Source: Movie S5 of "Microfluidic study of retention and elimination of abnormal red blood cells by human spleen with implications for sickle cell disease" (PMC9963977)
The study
The authors build an oxygen-controlled spleen-on-a-chip with two modules. One has narrow slits that model the gaps in the spleen's sinus walls; the other (M-Chip) has macrophages that model those resident in the spleen. They use it to study how red blood cells from healthy people and sickle cell disease patients are handled at different oxygen levels.

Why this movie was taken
It belongs to the M-Chip work on contact between flowing red cells and macrophages. Human THP-1 macrophages are cultured on the channel floor, and diluted blood with homozygous sickle (SS) red cells is perfused over them under hypoxia, set through a gas channel above. The movie follows one macrophage. Perfusion in these assays was about 0.1 mL/h. The view is a single greyscale panel between black side bars, with no fluorescent label. No clock, scale bar or flow arrow is visible in the frames supplied; playback speed and flow direction in the movie are not stated.

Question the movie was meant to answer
How do SS red cells flowing under hypoxia interact with an individual macrophage over time?

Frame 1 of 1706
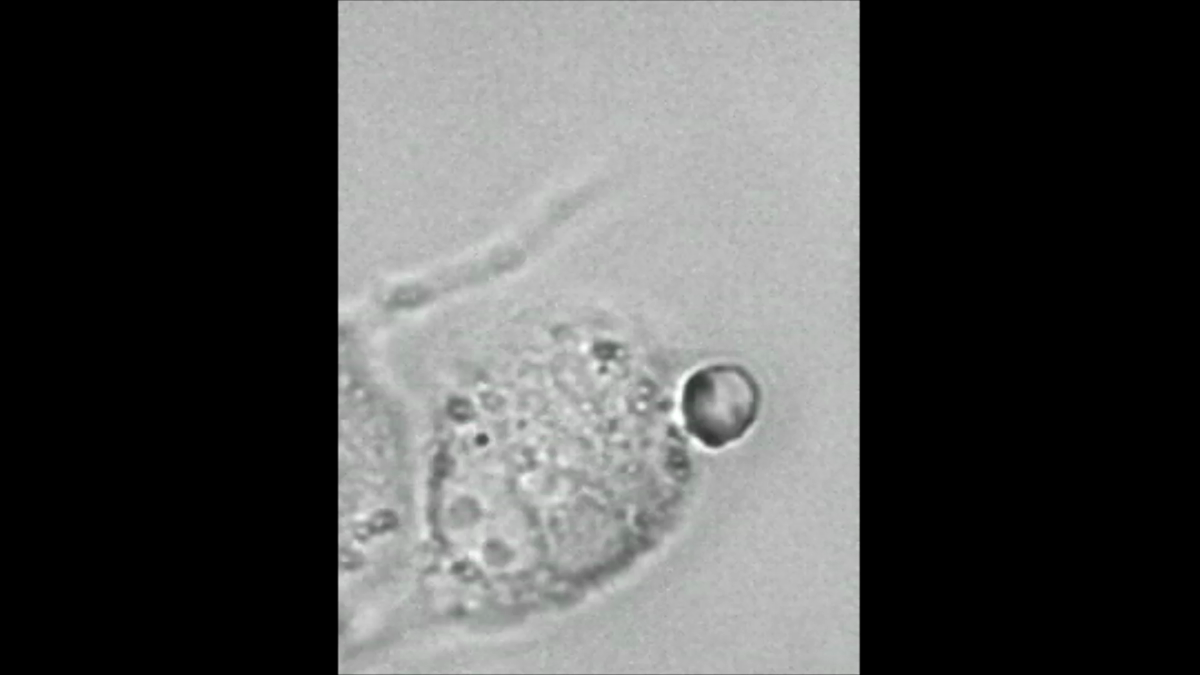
A THP-1 macrophage stands in here for the splenic red pulp macrophages, which test passing red cells and engulf damaged ones. From other work, exposed phosphatidylserine and bound antibody or complement promote capture, while CD47 on the red cell restrains it through SIRPα. Sickle cells tend to carry more of these "eat me" marks. In addition, low oxygen lets haemoglobin S polymerise, which stiffens and distorts the cell. The experiment asks whether hypoxic SS cells in flow are merely caught, or caught and then swallowed, which would require actin to push membrane around them.

At the start, the macrophage is well spread and full of granules and vesicles. A smooth oval region containing two round bodies is probably its nucleus with nucleoli. A second macrophage lies alongside, and a long thin process extends past the pair. One red cell sits against the macrophage's free edge, its strong contrast coming from dense haemoglobin. It is compact and slightly angular, without long spikes, so the frame cannot show how much polymer it holds. Most of its outline lies outside the macrophage and no phagocytic cup is evident, so the state is contact, probably adhesion. Only its staying put against flow would confirm a bond.

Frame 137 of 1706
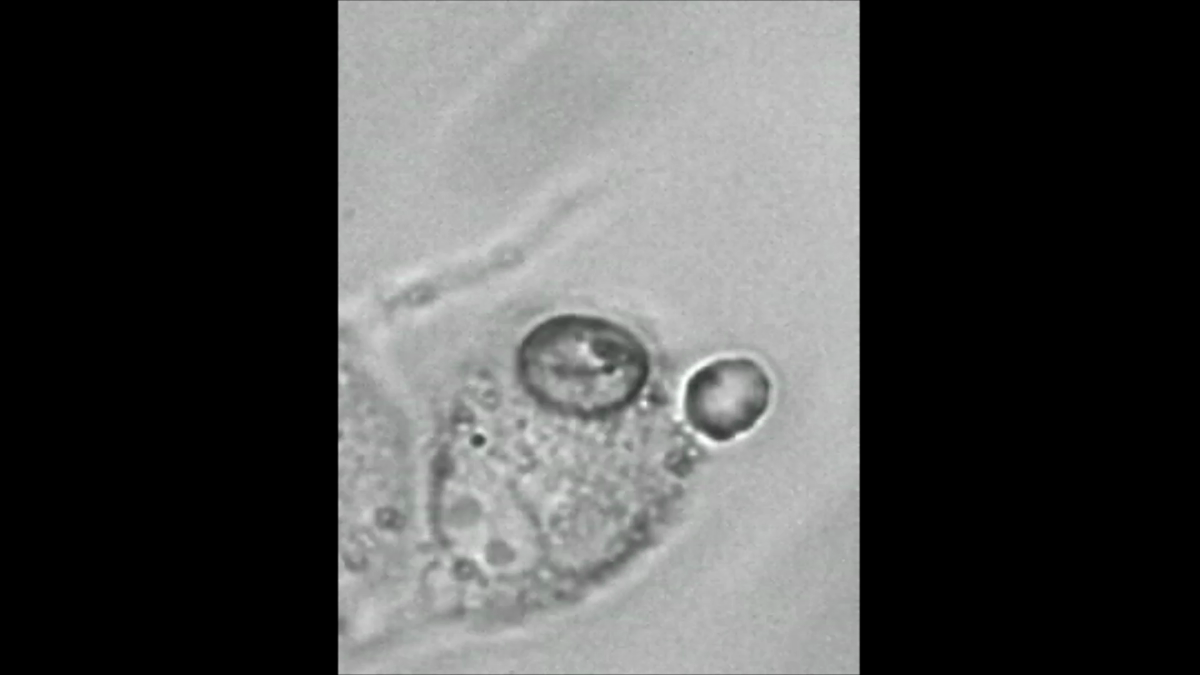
The macrophage keeps hold of its first red cell while others pass over it and even touch it, which now makes adhesion the best reading of that contact. The captured cell stays at the same spot on the free edge, but just before mid-interval it shifts slightly outward, turns and looks rounder, with no other cell in view. It is probably pivoting in the flow on a small patch of receptor bonds; a tilt could produce the rounder outline without any real change of shape.

Passing cells then test the captive itself. A tilted disc meets its outer side and a blurred cell overlaps it soon afterwards; both are gone almost at once, and the captive keeps its place. A single captive therefore catches neither of them, while its own bond withstands the traffic.

One folded or tilted red cell also appears over the macrophage and is soon gone. A broad, smooth oval cell now lies over it, with no long sickle spikes. Being above the macrophage is not being inside it, and this cell may just be passing. No cup closes around the captured cell, so the macrophage has retained it without visibly starting to engulf it.

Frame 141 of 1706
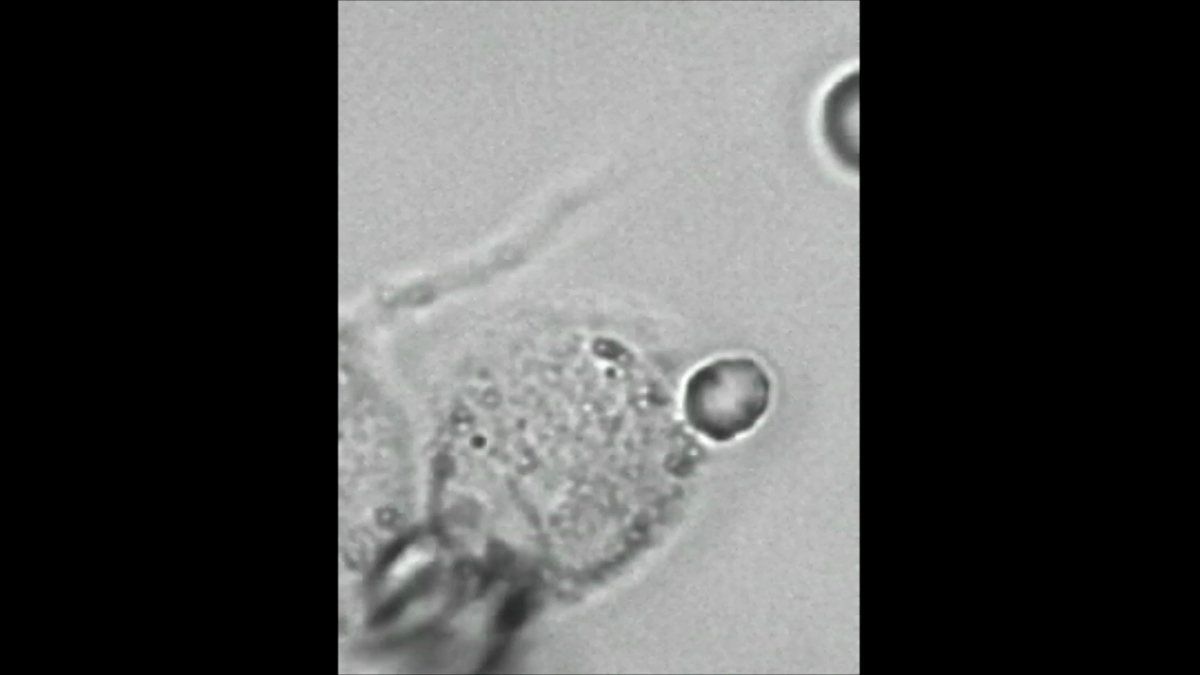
The macrophage keeps its one captured red cell while the broad oval cell above it is swept off almost at once, so that cell was passing over and not held. The dark granules seen through it remain in place in the macrophage. Another red cell, or the same one tilted, then lies close to the captured cell and is also gone by now. Closeness alone does not secure capture; a lasting bond probably needs direct contact and enough ligand on the red cell.

A large, streaked body also sweeps past on the captive's side, and a similar one now overlies the macrophage's nuclear end. They are bigger than one red cell and might be clumps of red cells, though debris is possible. The streaks of the first lie along the flow, so fast motion probably draws them and they are no evidence of elongated, polymer-filled cells. The captured cell neither shifts nor turns throughout, which suggests firm adhesion, but still no membrane cup rises around it.

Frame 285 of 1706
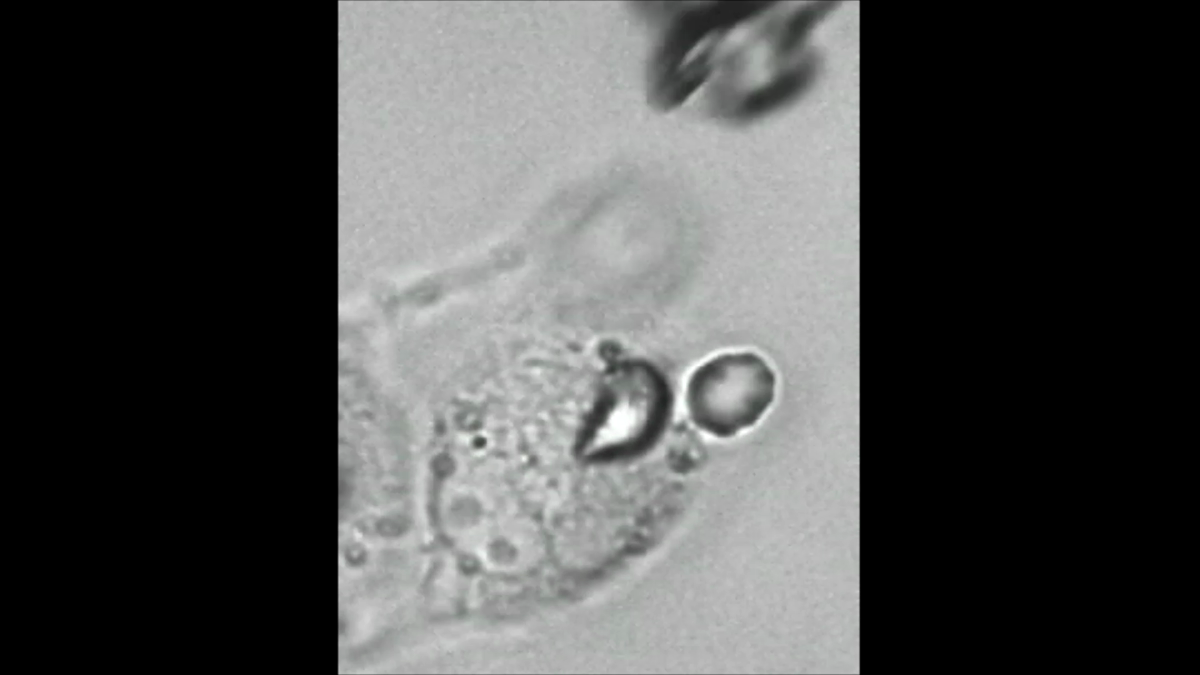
The macrophage now appears to hold a second red cell, this one plainly sickled. An elongated, angular cell crosses above its nucleus late in the interval. Soon afterwards a crescent with one sharp tip, perhaps the same cell turned, lies over the macrophage beside the first captive. It then keeps its place and orientation while neighbouring cells are carried off, so it is probably adherent, although the first captive may also be blocking its path. The pointed shape fits haemoglobin S polymer stiffening the cell. A rigid cell may resist peeling by flow, and exposed ligands could strengthen its grip.

The crescent appears abruptly with its whole outline sharp, which favours attachment on top of the macrophage over engulfment. The first captive barely moves, and neither cell shows a clear cup.

The striated body over the nuclear end has gone, uncovering both nucleoli. A joined group of angular red cells also passes without staying, which makes red-cell clumps more plausible for such bodies than debris.

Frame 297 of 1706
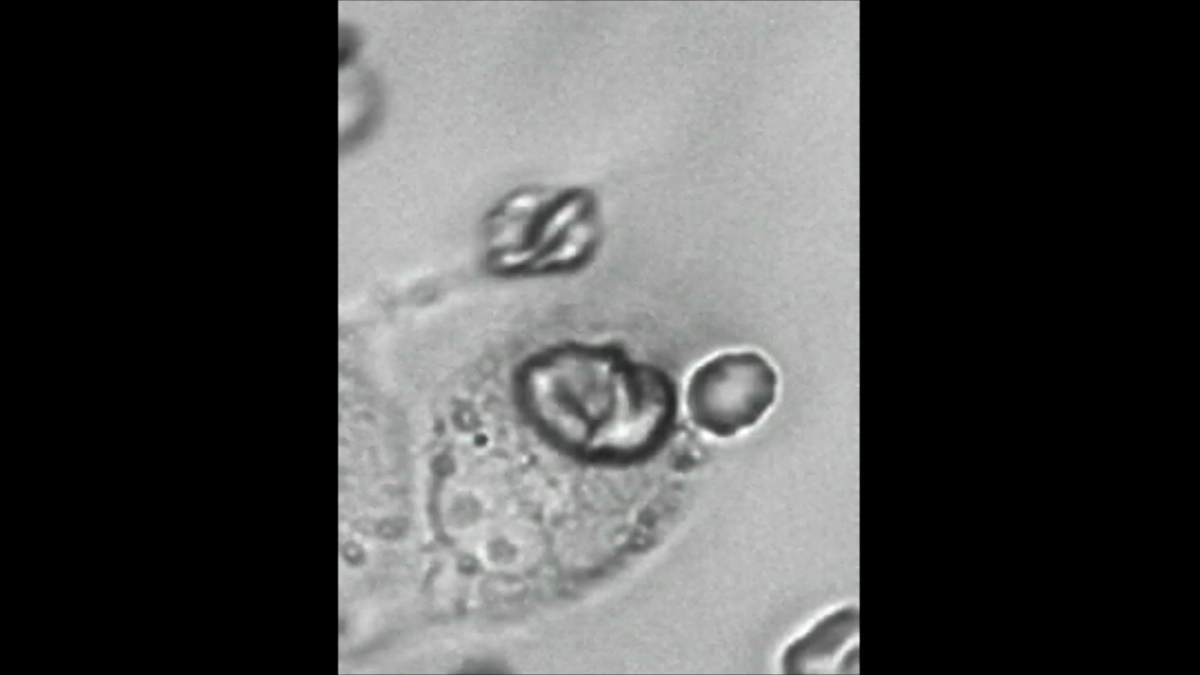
The macrophage keeps both captives, and the sickled one now seems to be catching a further red cell. The crescent holds its place and orientation while other cells drift past, which strengthens the case for adhesion. A round cell with a dense centre, perhaps a target cell, then arrives over the nuclear end and touches the crescent's tip. By the end that spot is clear, and a broad, creased cell lies against the crescent's hollow side, probably the same cell swung round by the flow. The crescent's outer curve persists and a notch marks the junction, so two overlapping cells fit better than one that has unfolded.

The rigid crescent may act as an obstacle, or the newcomer may bind it or the macrophage directly; a brief collision is equally possible until it is seen to stay. The first captive does not budge, and no engulfing cup is evident. A ridged red cell, probably distorted by polymer, also appears over the long process, but whether it is held is unknown.

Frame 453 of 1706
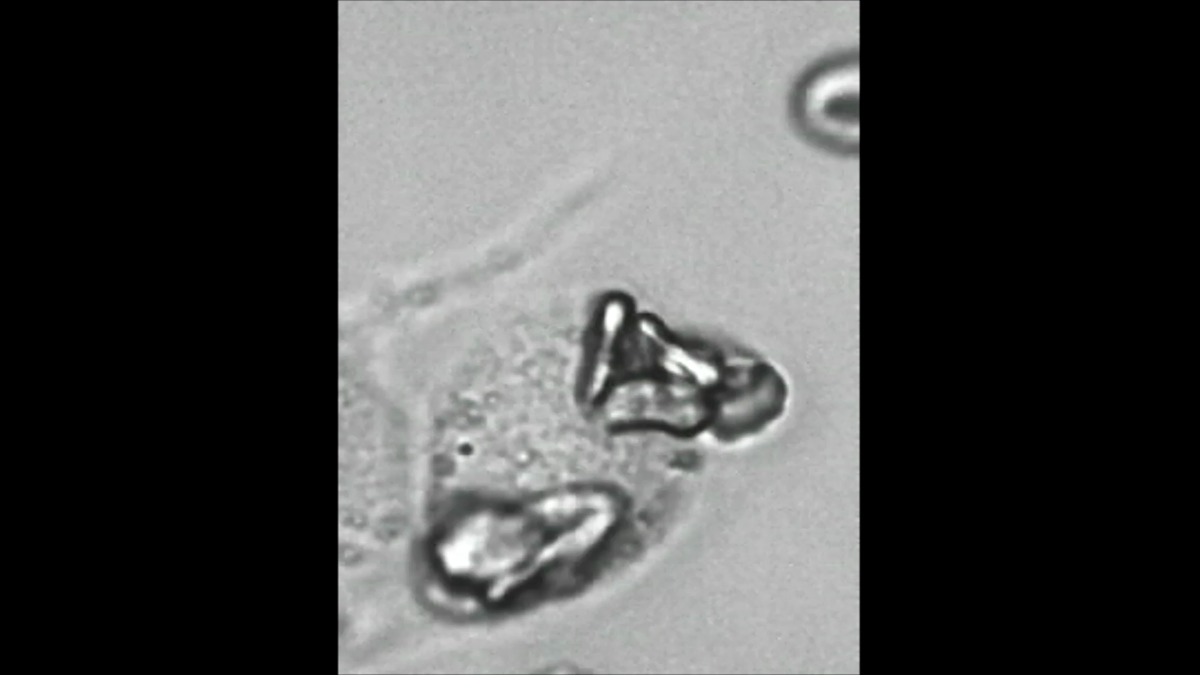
The macrophage now anchors a small cluster of sickled red cells, and captured cells seem to help catch others. Early on, the overlapping pair gives way to a folded, ridged cell and a pointed, curved one wedged against the first captive. These are probably the same two cells turned by the flow, though replacement is possible. They then hold still for about half the interval, while the ridged cell over the long process is gone, so that cell was not retained.

A pale, round cell touches the cluster and leaves. Soon afterwards a stiff, angular cell appears to lodge between the captives, while the curved cell turns and overlaps the first captive. A thin rod also touches the top but does not stay. Polymer-stiffened cells probably jam together, with adhesion to the macrophage holding the base; red cell-to-red cell bonds may add grip.

Another angular body, probably two sickled cells, now covers the nuclear end, its retention untested. The captives keep sharp outlines without a visible cup, so accumulation is outpacing any engulfment.

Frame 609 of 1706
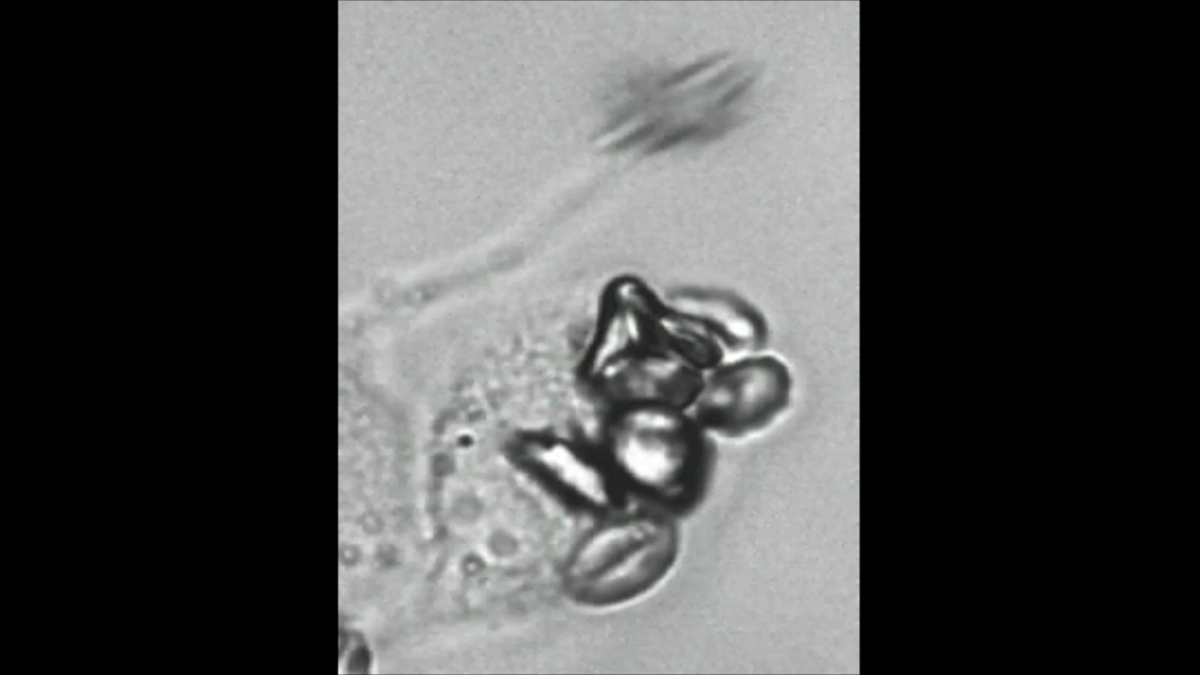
The macrophage's captured cluster grows mainly by recruiting passing red cells along its edge, and shape alone does not decide who stays. The angular body over the nuclear end runs into the cluster early and is swept off, so bulk and distortion were not enough to hold it. A round, target-like cell then lodges against the cluster and keeps its place for much of the interval. That suggests that jamming against captives, adhesion to them or to the macrophage, or both can hold even a cell without obvious sickling.

Growth then speeds up. A pale elongated cell joins the outer side, either new or the former curved cell displaced, and the first captive is uncovered beside it. A jagged, probably polymer-distorted cell lodges beside the round one. Late on, a dark clump sweeps over the nuclear end toward the cluster, and in the next step the jagged cell turns to a narrower profile, the round cell's ring-like face is replaced by a bright centre with a broad dark rim, and their neighbour changes too. Such a simultaneous change fits captives knocked into a new packing, perhaps with an added cell overlapping the round one. A creased oval cell then touches the cluster's base, its retention untested. The macrophage stays spread, with no clear cup: capture continues without visible engulfment.

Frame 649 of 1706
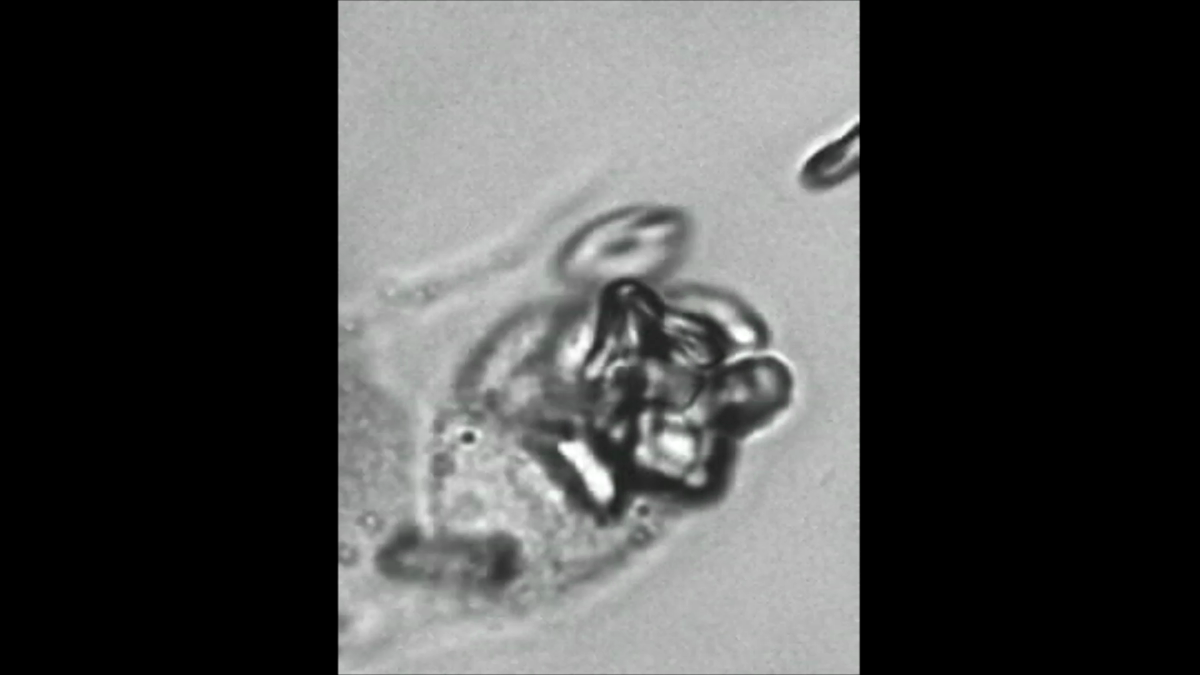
The macrophage adds no lasting captive over this interval, but the cells it already holds go on settling into a tighter packing. The rounded cell at the cluster's base becomes angular within the first half, with a squarer pale centre and a distinct outer corner, and then keeps that form. The change follows closely on the knock that repacked the cluster, comes in small steps as another cell strikes that outer corner and a blurred body sweeps over the captives, and is shared by the central neighbour, which creases at the same time. Squeezing, tilting or overlap is therefore the likelier reading. Haemoglobin S could also be polymerising in these cells under low oxygen, but their shapes alone cannot show it. Either way, the base becomes more closely fitted, which may help lock the cluster together.

The creased oval cell that had joined last is lost early, so its contact was brief. Rounded, rod-like and pale cells pass over the nucleus or touch the cluster without staying. The new pale oval by the tip and the broad cell over the macrophage are untested. The captives remain exposed, with no clear engulfing cup.

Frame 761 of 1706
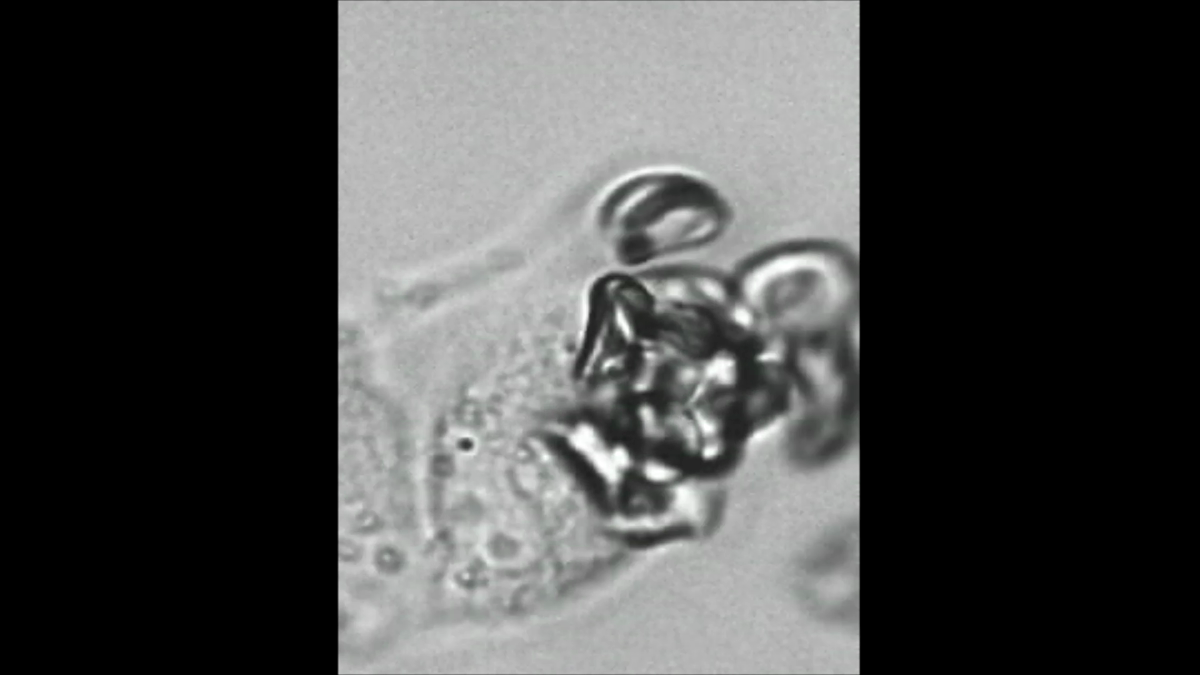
The macrophage keeps its cluster, which repacks again and gains at least one more captive. The cells over the macrophage and by the tip are swept off early. A knobbly cell or small group, probably polymer-distorted, touches down over the nuclear end, then appears at the cluster's base and outer side in successive steps and is gone, so distortion alone again fails to secure capture.

During a quiet spell, a bright, branching boundary slowly forms between the base cell and the outer captive. An oval cell then strikes the base; the square pale centre breaks up, and the new arrangement lasts. Slow creeping of captives into tighter overlap, finished by a push from outside, fits this order of events, although tilting alone could also redraw the boundary.

A folded cell then wedges against the base and stays, while an oval neighbour touches it and leaves. Late on, a spindle-shaped cell reaches the outer side; by the end, rounded and elongated cells crowd there and the outer captive looks jagged, through overlap or deformation. These arrivals, and the folded cell near the tip, are untested. No engulfing cup is evident.

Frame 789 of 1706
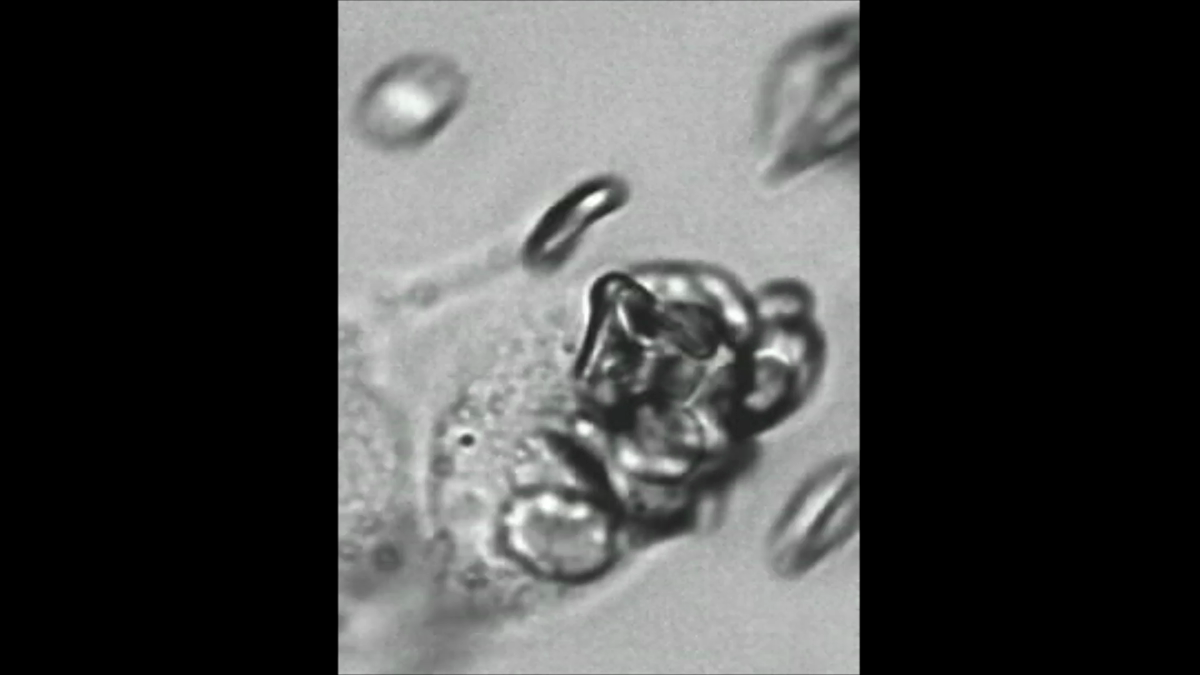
The cluster trades brief contacts for a new lasting catch on its outer side. The rounded and elongated cells crowding there are swept off first, leaving a compact knob, so the outer captive's jagged look came at least partly from overlap. An oval cell then comes close, and soon afterwards a curved, lobed body, probably one or two red cells, sits at that flank and holds its form to the end. Over the same step, the folded base cell loses its bright face and becomes a narrower, darker profile, and the neighbouring captives repack. The newcomer probably pushed or turned them, though flow could do the same.

Two large bodies, probably red-cell clumps, separately overlie the nuclear end and reach the cluster's edge, yet both leave. Greater bulk may catch more drag than a few bonds can resist. The cluster's upper captives barely move, suggesting firm anchoring. A rounded, scalloped cell now touches the base, and a bent rod lies by the long process; both are untested. No engulfing cup is evident.

